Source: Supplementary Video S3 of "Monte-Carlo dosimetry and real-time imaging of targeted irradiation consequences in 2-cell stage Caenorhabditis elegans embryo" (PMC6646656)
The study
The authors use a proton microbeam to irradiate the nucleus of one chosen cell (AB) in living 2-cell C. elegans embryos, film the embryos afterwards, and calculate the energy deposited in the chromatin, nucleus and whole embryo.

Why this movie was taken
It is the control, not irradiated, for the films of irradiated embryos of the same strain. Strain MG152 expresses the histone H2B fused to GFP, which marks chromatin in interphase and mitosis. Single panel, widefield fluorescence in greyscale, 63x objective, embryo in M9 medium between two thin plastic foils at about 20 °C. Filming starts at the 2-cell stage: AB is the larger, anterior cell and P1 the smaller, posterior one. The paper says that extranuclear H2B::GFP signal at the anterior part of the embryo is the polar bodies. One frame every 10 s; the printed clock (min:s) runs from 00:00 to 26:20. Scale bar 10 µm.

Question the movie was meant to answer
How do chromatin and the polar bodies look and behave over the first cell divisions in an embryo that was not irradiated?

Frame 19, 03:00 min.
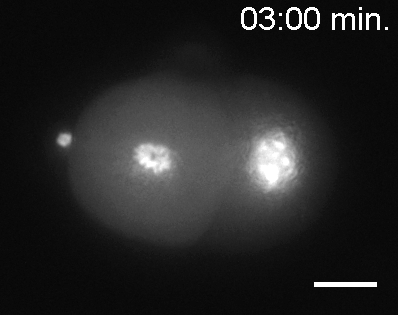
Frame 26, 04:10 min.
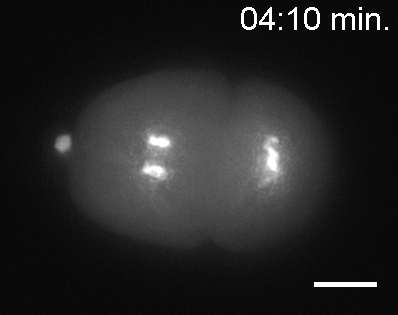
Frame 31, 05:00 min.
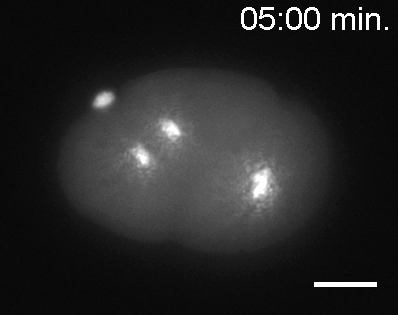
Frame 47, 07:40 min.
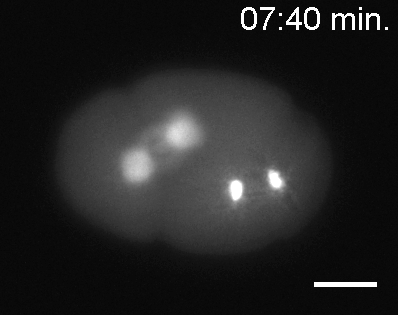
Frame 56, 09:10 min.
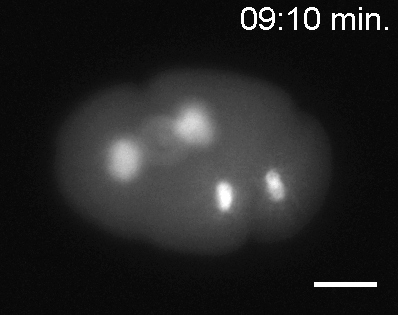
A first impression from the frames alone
The polar body leaves the surface and plunges into the AB cytokinetic furrow. Seen: the polar-body H2B spot slides along AB's surface, then moves inward by about 6 µm between 06:20 and 07:00, ending between the ABa and ABp nuclei as AB's furrow forms. After that only a defocused glow remains there. Inference: contractile cortical flow toward the furrow probably drags an attached corpse inward, so division itself could deliver it for uptake. The paper's irradiated embryo of this strain also shows a slide to the furrow, so this may be a normal behaviour of this preparation. Optical depth prevents a direct view of whether the body enters a cell or lies between cells.

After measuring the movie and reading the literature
Polar body carried inward as a cell divides
In the one unirradiated worm embryo filmed here, the polar body on the front cell's surface moves about 7 µm inward in 40 seconds as that cell's cleavage furrow forms, which the source paper already describes and marks in a figure.

The inward movement is real, seen in 1 of 1 control embryo, but the source paper already reports it. What moves the body, and whether it ends between cells or inside one, cannot be tested here: there is no membrane or myosin label and no z-stack.

The second polar body sits on the anterior surface of AB. As AB enters anaphase the body slides about 40 degrees round the surface over frames 27-34, while the AB chromosome axis turns 36 degrees; both then stop. The control's slide is therefore best read as turning of the cell or embryo, and not as flow toward the furrow. It leaves the body in the division plane. Then, as the furrow notch appears, the body moves inward along the furrow axis, about 6.5-7 µm in 40 s. A control line shows no such travel.

Focus jumps at frames 40, 43-44 and 112-113 change the spot into a disc of about 8 µm and back, but its path is continuous. Contrary to the first reader, it is not just lost: the disc is visible to frame 112 and then sharpens in the centre of the embryo, beside sharp EMS chromosomes. This favours an internal position; depth is inferred from focus. Identity across frames 44-60 rests on the eye, since contrast on the furrow line is then no better than on the control line.

In the single other H2B movie, irradiated S4, the body slides to about 91 degrees from the AB chromatin axis. Its first 3 µm inward (frames 38-44) stand above control level (contrast at least 7.5 against at most 3.0); the later leg is seen by eye but is measured at 3.6-6.7 against up to 5.6. I therefore withdraw the suggestion that its migration is slowed and not stopped, as the paper says. The other four movies cannot test this.

The best explanation is passive carriage by the ingressing furrow. The paper says the second polar body is drawn between cells by the ingression furrow, and Fig. 5a marks it in this control. Supplementary Fig. S3 could be read only as a legend. The nearest other paper opened puts internalisation 5±2 min after the 4-cell stage, normally by AB blastomeres. Only a speed and an angle from one embryo are added.

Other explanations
1. Turning of AB or the embryo: about 80% likely as main cause of the control's surface slide; under 5% for the inward step, when the axis is still (frames 35-39) and the body moves radially.
2. Passage over the top or bottom surface, projected between the nuclei: about 7%. For: strong defocus at frames 44-112. Against: central and sharp together with EMS chromosomes at 150-159. No z-stack.
3. Different object at frame 43 or after 60: about 3%. For: weak contrast at 44-46. Against: continuous path 39-43 and disc followed by eye.
4. Focus artefact as cause of motion: under 2%.
5. Active phagocytic pull: about 5-8%. The step takes 40 s at furrow onset; published internalisation is 5±2 min after the 4-cell stage. Not excluded without an actin or membrane marker.

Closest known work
Nearest: PMC6646656 (source, opened): same movie and same statement. Left as new: only the speed and the angle relation, from one embryo.
PMC11581207 (opened, passages): second polar body internalised 5±2 min after the 4-cell stage (n = 11 controls), normally by AB blastomeres, scored with a membrane marker; passages read do not describe furrow carriage. The original engulfment study it cites (its ref 2) was not found in open form.
PMC5087666 (opened, passages): midbody phagocytosis in the same embryo; different cargo.
PMC7394549, PMC6803361 (opened; no match for 'polar bod'; flows known from abstracts): chiral and rotational cortical flow, possible drivers of AB turning.

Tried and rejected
Focus jumps as cause of the motion: rejected, path continuous. Repeated frames: none. Automatic late tracking: failed in checks, discarded. Surface slide as evidence for cortical flow: rejected for the control, turning matches it. S4 'slowed not stopped' as a finding: withdrawn; at frames 45-51 contrast is 3.6-6.7 against 2.2-5.6 for the control line. S1, S2, S5, S6: polar body not visible. Supplementary Fig. S3 image: could not be opened.

